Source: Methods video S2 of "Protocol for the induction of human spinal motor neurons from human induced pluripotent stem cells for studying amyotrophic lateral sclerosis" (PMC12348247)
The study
The authors turn human induced pluripotent stem cells (iPSCs) into spinal lower motor neurons, using three small molecules and then a Sendai virus carrying the transcription factors Lhx3, Ngn2 and Isl1. They image the cells over days for ALS research.

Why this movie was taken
It is the GFP channel of a representative recording for single-cell survival analysis (Video S1 is listed as phase contrast for the same analysis). For this assay, cells in a 12-well plate receive a 10:1 mixture of virus without and with EGFP, so EGFP (white on dark grey) marks only some of the cells. The view is a 5 × 5 mosaic of adjoining tiles, taken with a ×10 objective on a BioStation CT; tile edges are visible. The protocol gives 6 h between images, within days 11–21. Only about 20 of the 86 video frames are distinct. The cell line (healthy 201B7 or TARDBP M337V A3411), any treatment, exact start time and scale are not stated.

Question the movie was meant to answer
What happens to individual EGFP-labelled cells over the recording, and when?

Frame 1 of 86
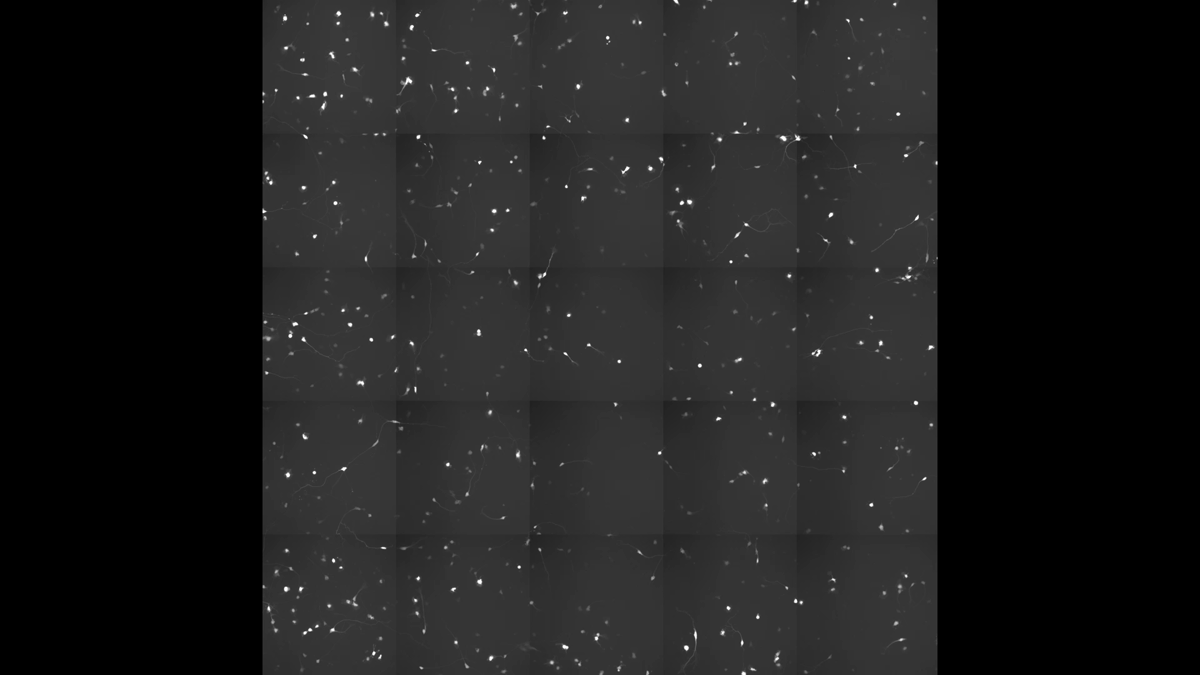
These are human iPSC-derived cells being driven toward a spinal motor neuron fate by Lhx3 and Isl1, which specify motor neuron identity, and Ngn2, which promotes neuronal differentiation. Sendai virus delivers all three as an RNA that replicates in the cytoplasm without integrating into the genome. Because only a minority of the virus carries EGFP, it marks scattered cells within a larger unseen culture, so one soma and its neurites can be followed. EGFP is expected to fill the cytoplasm: a cell that ruptures should lose it, which makes sudden disappearance a proxy for death. Detachment, migration out of view or falling viral expression could look similar. The recording asks how long each labelled cell lasts, a question relevant to ALS, in which motor neurons degenerate.

At the start the labelled population is plentiful but uneven in maturity or health. Some neurons have tapered somata and processes many cell-body lengths long, including three spindle-shaped cells strung along what looks like a shared neurite path. Many others are compact and round with no visible neurite; these may be immature, stressed or already dying, or their processes may be too dim to resolve. The wide range of EGFP brightness probably reflects differing viral load and expression, along with cell rounding and focus. One frame cannot separate these states.

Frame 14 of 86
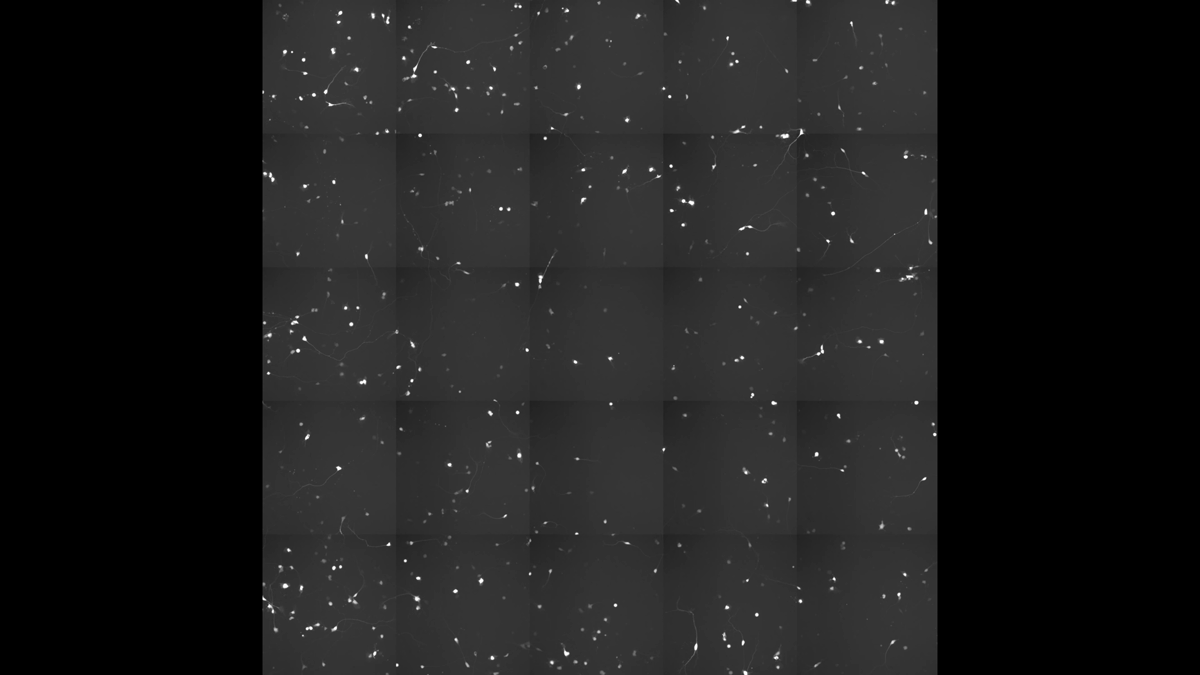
Over roughly three acquisitions (nominally about 18 h), the culture splits: some labelled neurons build neurites while others already lose theirs. In a crowded patch, two compact cells put out long processes one after the other, so at least some round cells in the first frame were probably immature rather than dying. A nearby bright cell develops a thick neurite, and a long-process neuron elsewhere extends farther. Such growth requires microtubule assembly and membrane delivery, and suggests these cells are healthy.

Having a long neurite does not guarantee survival. One neuron in the upper left keeps a long, continuous axon through two acquisitions; by the third the axon is a faint row of dots and its soma is gone. A branched neuron near the top middle loses its distal branches to beads while its trunk stays continuous, and only one of the three somata strung along the shared path remains clearly visible. Beading is typical of degenerating axons.

At the latest acquisition several bright round cells, including a touching pair, vanish, but similarly bright ones appear on bare ground in the same step. In phase contrast of the same field, bodies leave the old spots and occupy new ones, so loosely attached cells were probably moved, perhaps by a medium change, and cannot be counted as deaths.

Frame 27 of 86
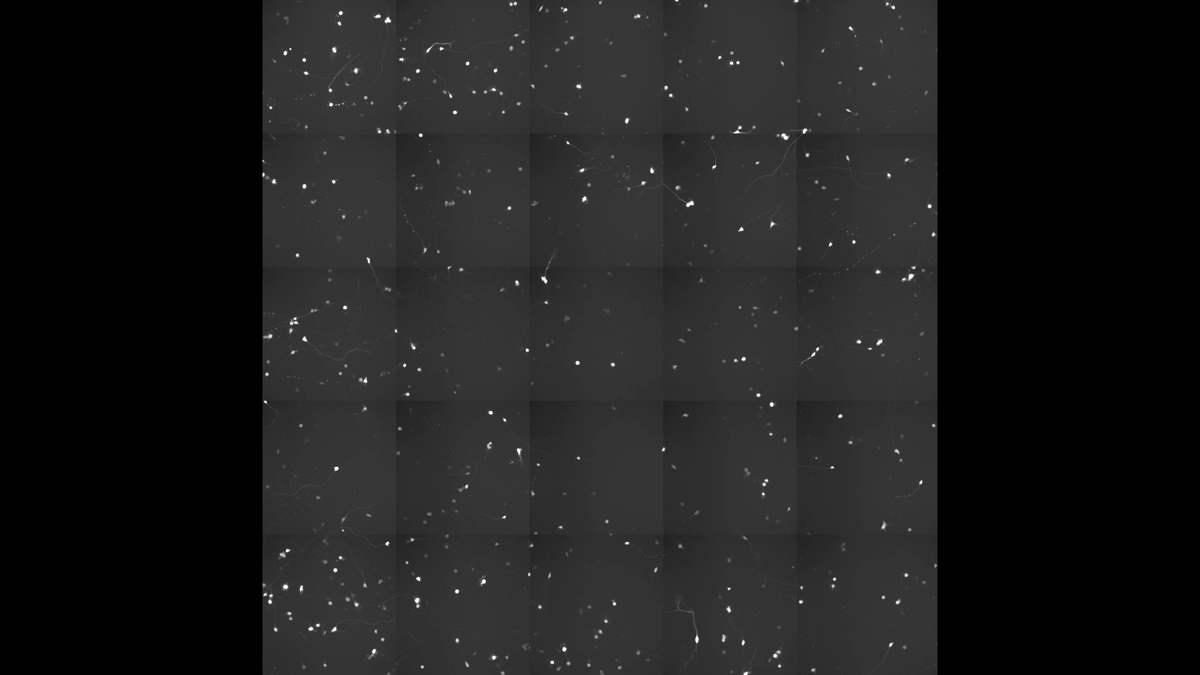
Axon breakdown and soma movement dominate the next three acquisitions (nominally about 18 h). The neuron with the very long axon near the culture's edge keeps that axon continuous, and still lengthening at its tip, until the last acquisition, when its whole visible length becomes a row of beads and its soma rounds. Active growth up to the previous image therefore did not protect it. A second neuron, in a crowded patch, also ends as a round soma beside a row of beads. Such beading often reflects calcium entry and microtubule breakdown, although in other axons swellings can form without a calcium rise [PMC9494812]; both somata still retain EGFP, so here axon damage precedes any loss of the cell body.

Other neurons relocate. Two touching somata separate when a small one shifts about two soma widths away, while its partner holds position behind its own fan-shaped process ending. Elsewhere a pair of somata edges toward a fan-shaped ending, probably by pulling nucleus and cell body forward. A missing cell may therefore have moved, so tracking must follow paths.

A compact pair shows a long neurite within about one acquisition, while three round neighbours disappear at different times, suggesting individual losses rather than collective detachment.

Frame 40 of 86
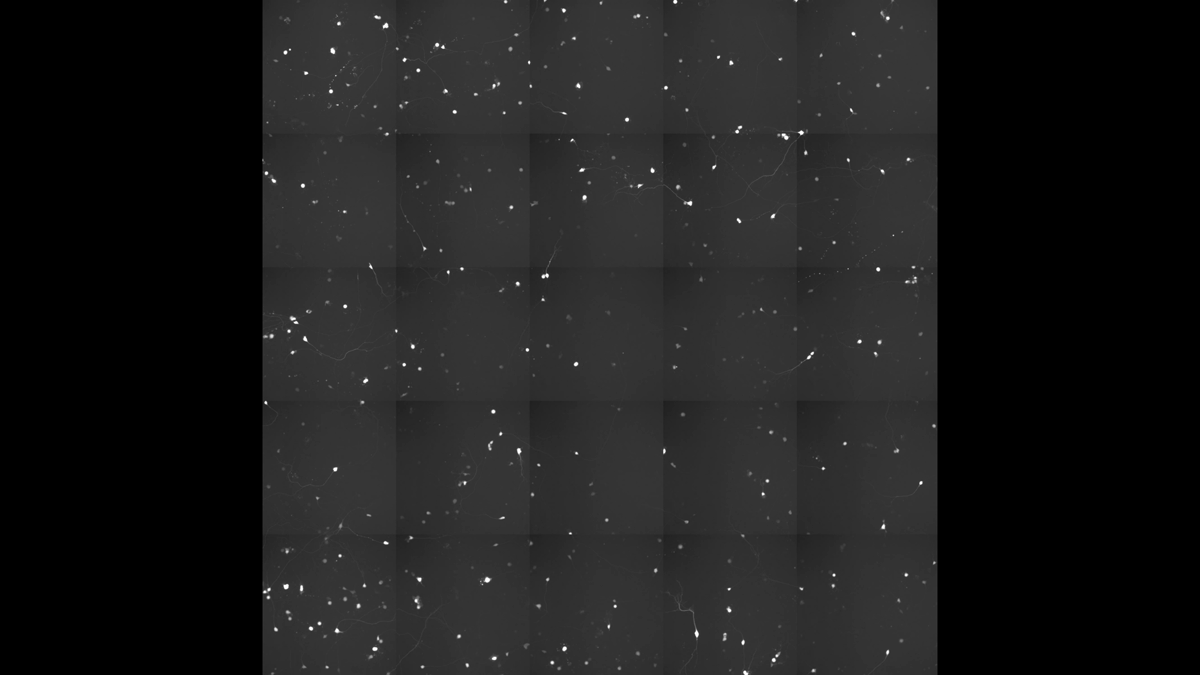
Axon breakdown is now followed by cell-body loss, over about three acquisitions (nominally 18 h). The edge neuron whose very long axon had beaded loses its soma by the next acquisition, yet most of the beads hold their line to the end; the beads probably seal in EGFP as separate membrane-bound fragments. The beaded neuron in the crowded patch also loses its EGFP, although phase contrast of the same field shows a body still sitting there, as expected if the membrane ruptured and let the protein out. Near the edge neuron, another cell rounds up as its neurite turns to beads, and its soma then stays visible but becomes smaller and dimmer, so the lag from axon damage to soma loss varies. A bright cluster breaks into small pieces, which suggests apoptosis. Several round cells vanish at different acquisitions, and about three quarters of the bright losses in this interval leave a body in place, so most are probably deaths rather than detachment.

Meanwhile, a neuron with a thick axon lengthens it and extends branches, and a spindle-shaped pair lengthens its shared process. Growth beside degeneration argues against uniform culture failure. One nearby soma loses its neurite but remains bright, so neurite loss need not mean prompt death.

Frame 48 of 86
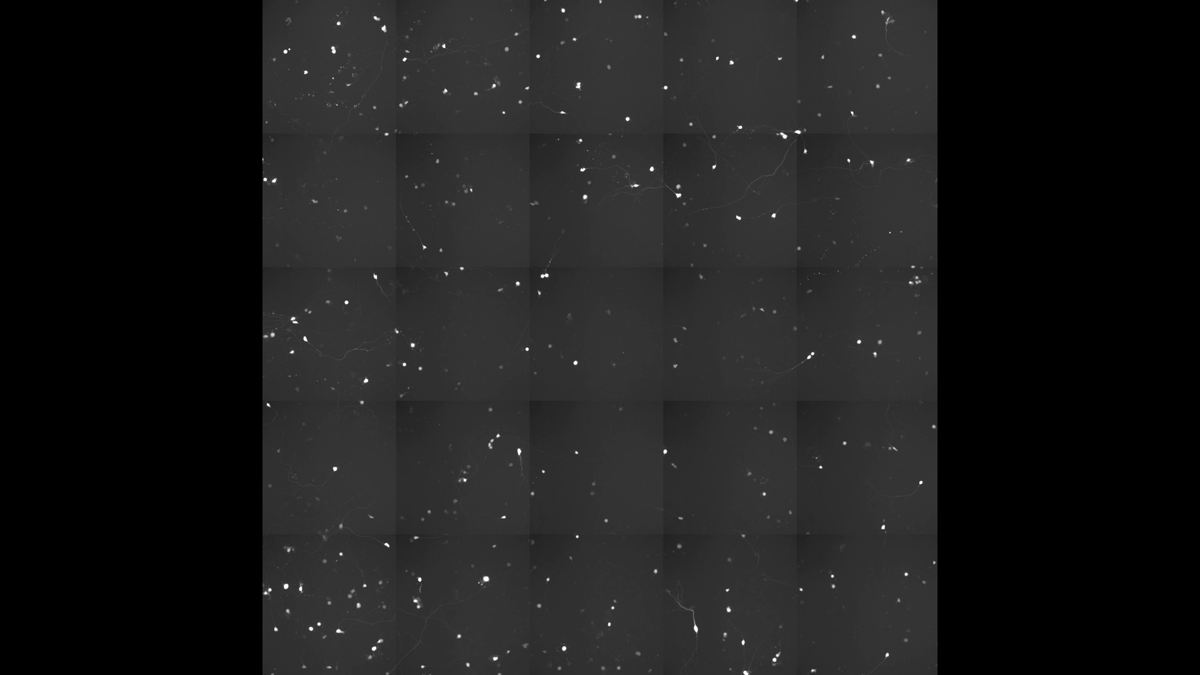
Growth and loss continue side by side over two acquisitions (nominally about 12 h). The neuron with a thick, branched axon extends that axon farther, and two neurons near the upper right edge gain long thin neurites where little or none was visible before, so some cells are still growing new processes this late. Another soma advances in two steps along its own thick leading process, probably through microtubule- and actomyosin-driven movement of the nucleus and cell body.

Losses remain scattered. Some bright round cells are gone or much dimmer after one acquisition; others stay bright, then vanish by the second, including the one beside the edge neuron's beads. A touching pair keeps two bright, round somata while their neurite fades and becomes patchy, which probably again means process damage before soma loss. The edge neuron's beads still hold their line but fade, suggesting that sealed fragments slowly leak or degrade.

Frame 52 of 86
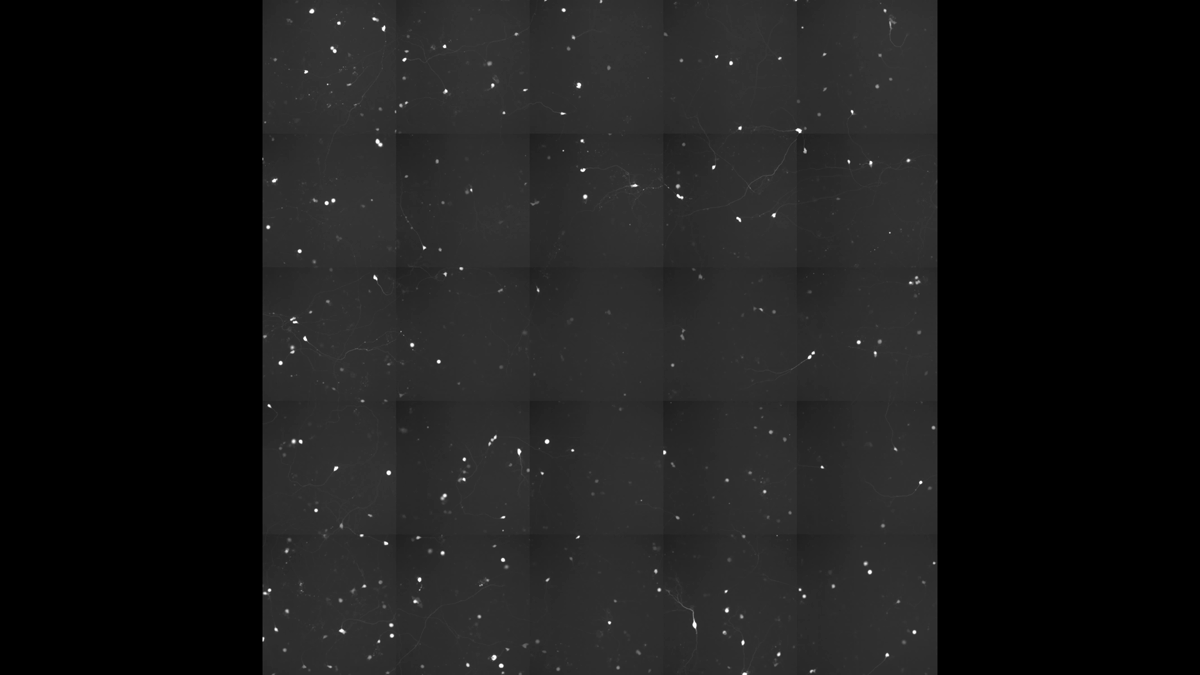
Many round EGFP-positive cells shift over about one acquisition (nominally 6 h), while neurite-bearing neurons mostly hold position. Across the mosaic, about a quarter of the bright cells vanish and almost as many appear on bare ground, including new pairs with no labelled precursor there. Phase contrast of the same field shows most old spots empty and bodies at the new ones, so loosely attached cells were moved rather than newly switching on EGFP, perhaps by a medium change or plate handling. This repeats the reshuffle of the first 18 h, and a round cell missing in this step cannot be assigned a death time.

The same disturbance probably peels off weakened neurons. The touching pair whose neurite had turned patchy loses both somata, and a large round cell leaves only fragments; in both cases the body is gone in phase contrast too. The edge neuron's beads have nearly all gone in this same step, so they may have been washed away rather than cleared. In the upper centre, a neuron with a branched, continuous axon now has beads along it.

Anchored neurons keep their processes: the thick-axon neuron shows another fine distal branch, and a compact cell in the lower left has a long, clear neurite. Faint processes become clearer across the whole field in this image, so some of this may be visibility rather than growth.

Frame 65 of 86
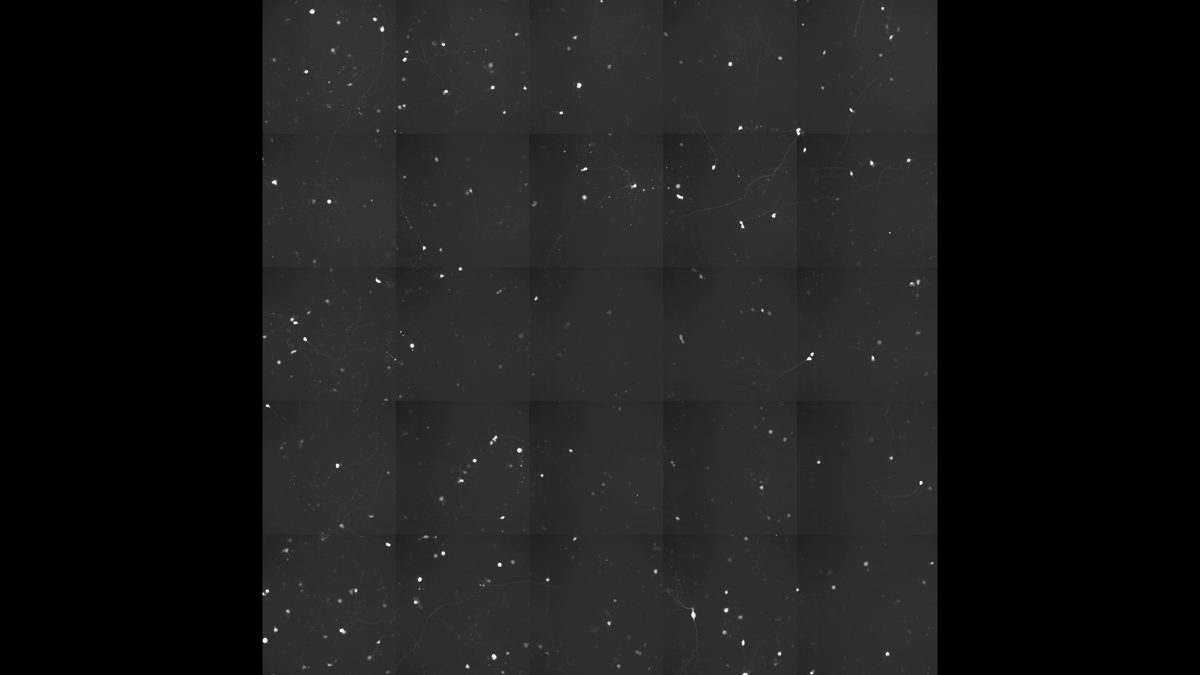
Axons break down one at a time over about three acquisitions (nominally 18 h), again before the cell bodies. One tapered neuron has rounded up beside a row of beads by the first acquisition, yet its soma stays bright to the end. A second keeps its long neurite through two acquisitions, then rounds and beads by the third. Between two adjoining neurons, an arching neurite also fragments while both somata persist and one keeps its other long axon. Damage can therefore stay confined to a single process, as expected of a local axon-degeneration program.

Many bright round cells disappear, several by the first acquisition, with few replacements. Unlike in the earlier reshuffling, about four in five leave a body in place in phase contrast of the same field, so EGFP has probably escaped from cells that died where they sat; detachment explains only a minority.

Other neurons stay active: one long neurite extends steadily across bare ground, a neuron near the upper right edge now has long, thin processes, and a soma shifts toward its branched process, probably by nucleokinesis.

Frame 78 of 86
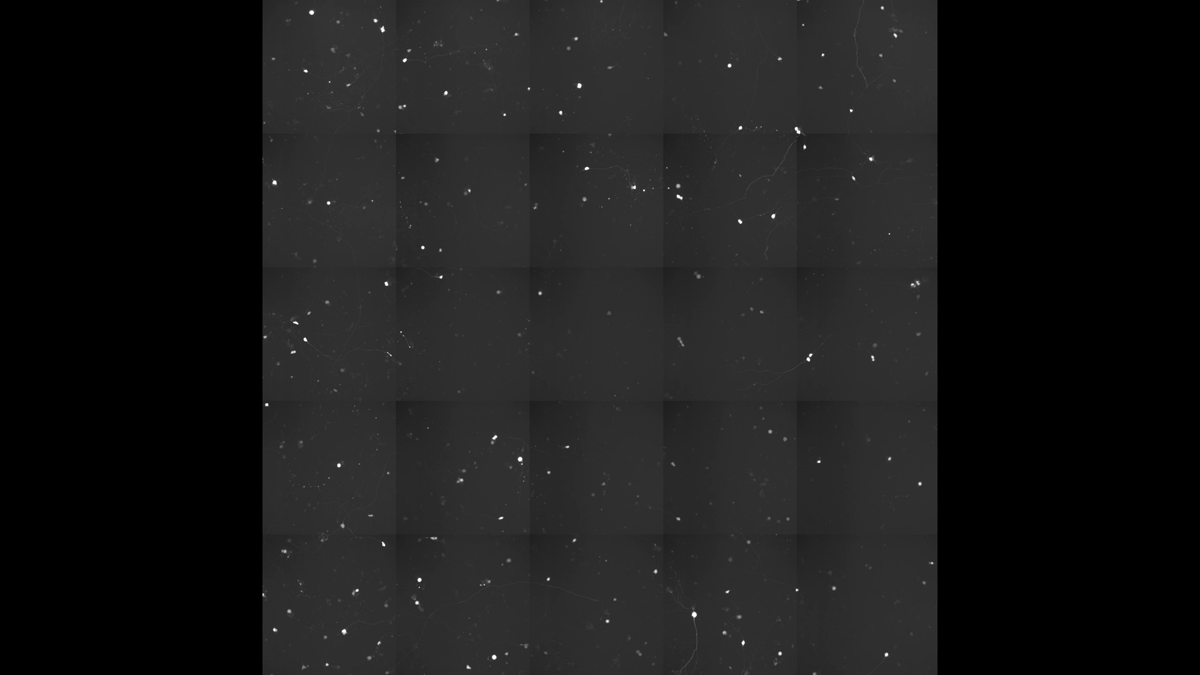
Selective axon loss continues alongside growth over three acquisitions (nominally about 18 h). One neuron keeps its soma bright but loses its long side neurite by the first acquisition. In the same step the arching neurite near the lower right edge turns to beads, which then thin out beside a soma that stays bright. A neuron with a branched axon toward the upper right shows the order clearly: its axon is a line of beads by the first acquisition, its rounded soma persists through the second, and the soma is gone by the third. Bright round cells also vanish at different acquisitions with few replacements, and nearly all leave a body in phase contrast of the same field, fitting death in place.

The large bipolar neuron near the bottom does not break down. Its soma stops advancing and becomes more compact, its upper branched arbor dims by roughly a third but stays traceable, and its lower process stays continuous and brightens. EGFP-filled cytoplasm is probably shifting between processes.

Survivors keep extending: a long neurite near the upper right edge advances at every acquisition, another lengthens across bare ground near the bottom, and a long axon that appears to come from a neuron near the upper right edge grows past a neighbour's soma and turns downward, its tip advancing about five soma widths per acquisition. Growth capacity therefore persists late in the recording.

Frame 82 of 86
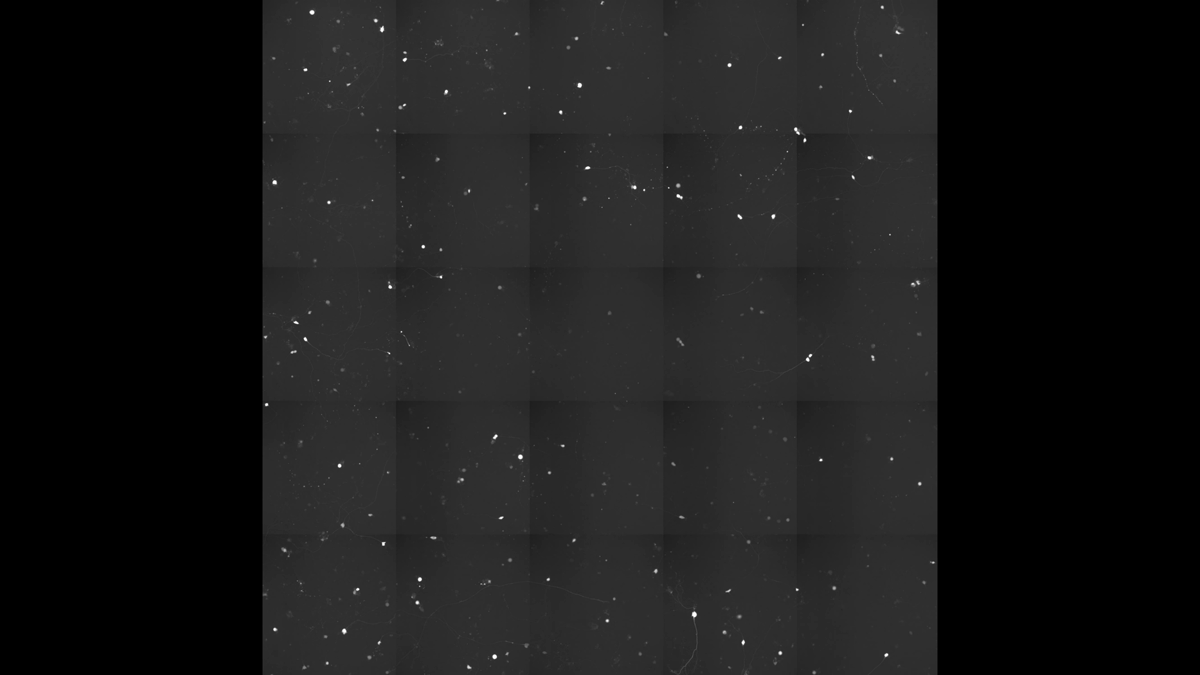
Axon breakdown now reaches some of the neurons that had been growing, within about one acquisition (nominally 6 h). A neuron in the upper right had a long, branched and continuous axon; its visible length is now a row of beads, while a bright soma remains at its origin. So many beads along the path between images suggests fast cytoskeletal collapse throughout the axon, though patchy EGFP could exaggerate it. Just below, two neurons keep bright somata and the slightly beaded process that links them, so the collapse spares close neighbours. The axon growing downward past them goes on farther still, its tip advancing about eight soma widths in this one step while its shaft thins.

The long neurite near the upper right edge reaches farther than before but is now studded with beads, so it probably grew before it began to fail; recent growth therefore does not guarantee an axon's survival. Elsewhere, the neurite crossing bare ground near the bottom advances slightly, and the large bipolar neuron keeps its lower process and its dimmer upper arbor. Most round cells persist, so this interval shows axon damage more than soma loss.

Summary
Human iPSC-derived cells are driven toward a spinal motor neuron fate by Lhx3, Ngn2 and Isl1, and EGFP fills a sparse subset. The recording spans 19 nominal 6 h steps, or just under five days. In the first 18 h (frames 1–14), some compact cells put out long neurites while other neurons already lose axons. From then on axons break into bead rows one neuron at a time, often while the soma still holds EGFP. Beading probably reflects cytoskeletal collapse, perhaps with calcium entry. Some somata disappear within one acquisition; others stay bright for a day or more. Growth continues alongside loss: the thick-axon neuron extends and branches until its axon beads near the end (frame 82, about 114 h), while a neurite near the bottom edge and an axon in the upper right still advance. Twice, at frames 14 and 52 (about 18 and 72 h), many round cells shift position together, probably moved by handling. By frame 82 about two fifths as many labelled somata remain as at the start, with fewer continuous neurites.

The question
The movie answers it largely. Labelled cells follow different courses: some extend neurites, some lose axons before the soma (frames 27, 65, 82), and some lose EGFP at scattered times. The clearest history is the edge neuron: its axon lengthens until frame 22 (30 h), is beaded by frame 27 (36 h), and its soma is gone one acquisition later. Event times are good only to about 6 h. The phase-contrast movie of the same field tests whether disappearance means death. After 36 h and outside frame 52, about three quarters of bright cells that vanish leave a body in place (about a quarter expected by chance), as if EGFP leaked from cells that died there. At frames 14 and 52 most vacated spots are empty, so losses in those steps should not be scored as deaths. Nothing here links these losses to TARDBP M337V.

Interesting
First, axons often fail before somata, with a variable lag. This could reflect a SARM1-type axon-degeneration program. I am fairly sure of the order in several neurons, but the mechanism is a guess: in mice, Sarm1 deletion slows TDP-43-linked motor neuron degeneration [PMC6819591] but does not suppress it in the SOD1 G93A model [PMC6196650]. SARM1 knockout or inhibition, with calcium imaging and faster sampling, would test it.

Second, degeneration can be confined to one compartment. A branched neuron near the top middle loses its distal branches by frame 10 while its trunk stays continuous to about frame 35. Later an arching neurite between two neurons fragments while one of them keeps its other long axon for about a day (frames 57–78). Confidence is moderate, since crossing processes are hard to assign. Local axon stress in microfluidic chambers, or denser sampling with a second label, would help.

Third, the edge neuron's beads hold their line for roughly 30 h (frames 27–48), then mostly vanish at frame 52. This suggests sealed, adherent fragments with little clearance, perhaps because phagocytes are scarce. Persistence is clear; because the beads go in the same step that moves loose cells, they may simply have been washed off. Annexin V labelling, adding microglia and an undisturbed medium schedule would test it.

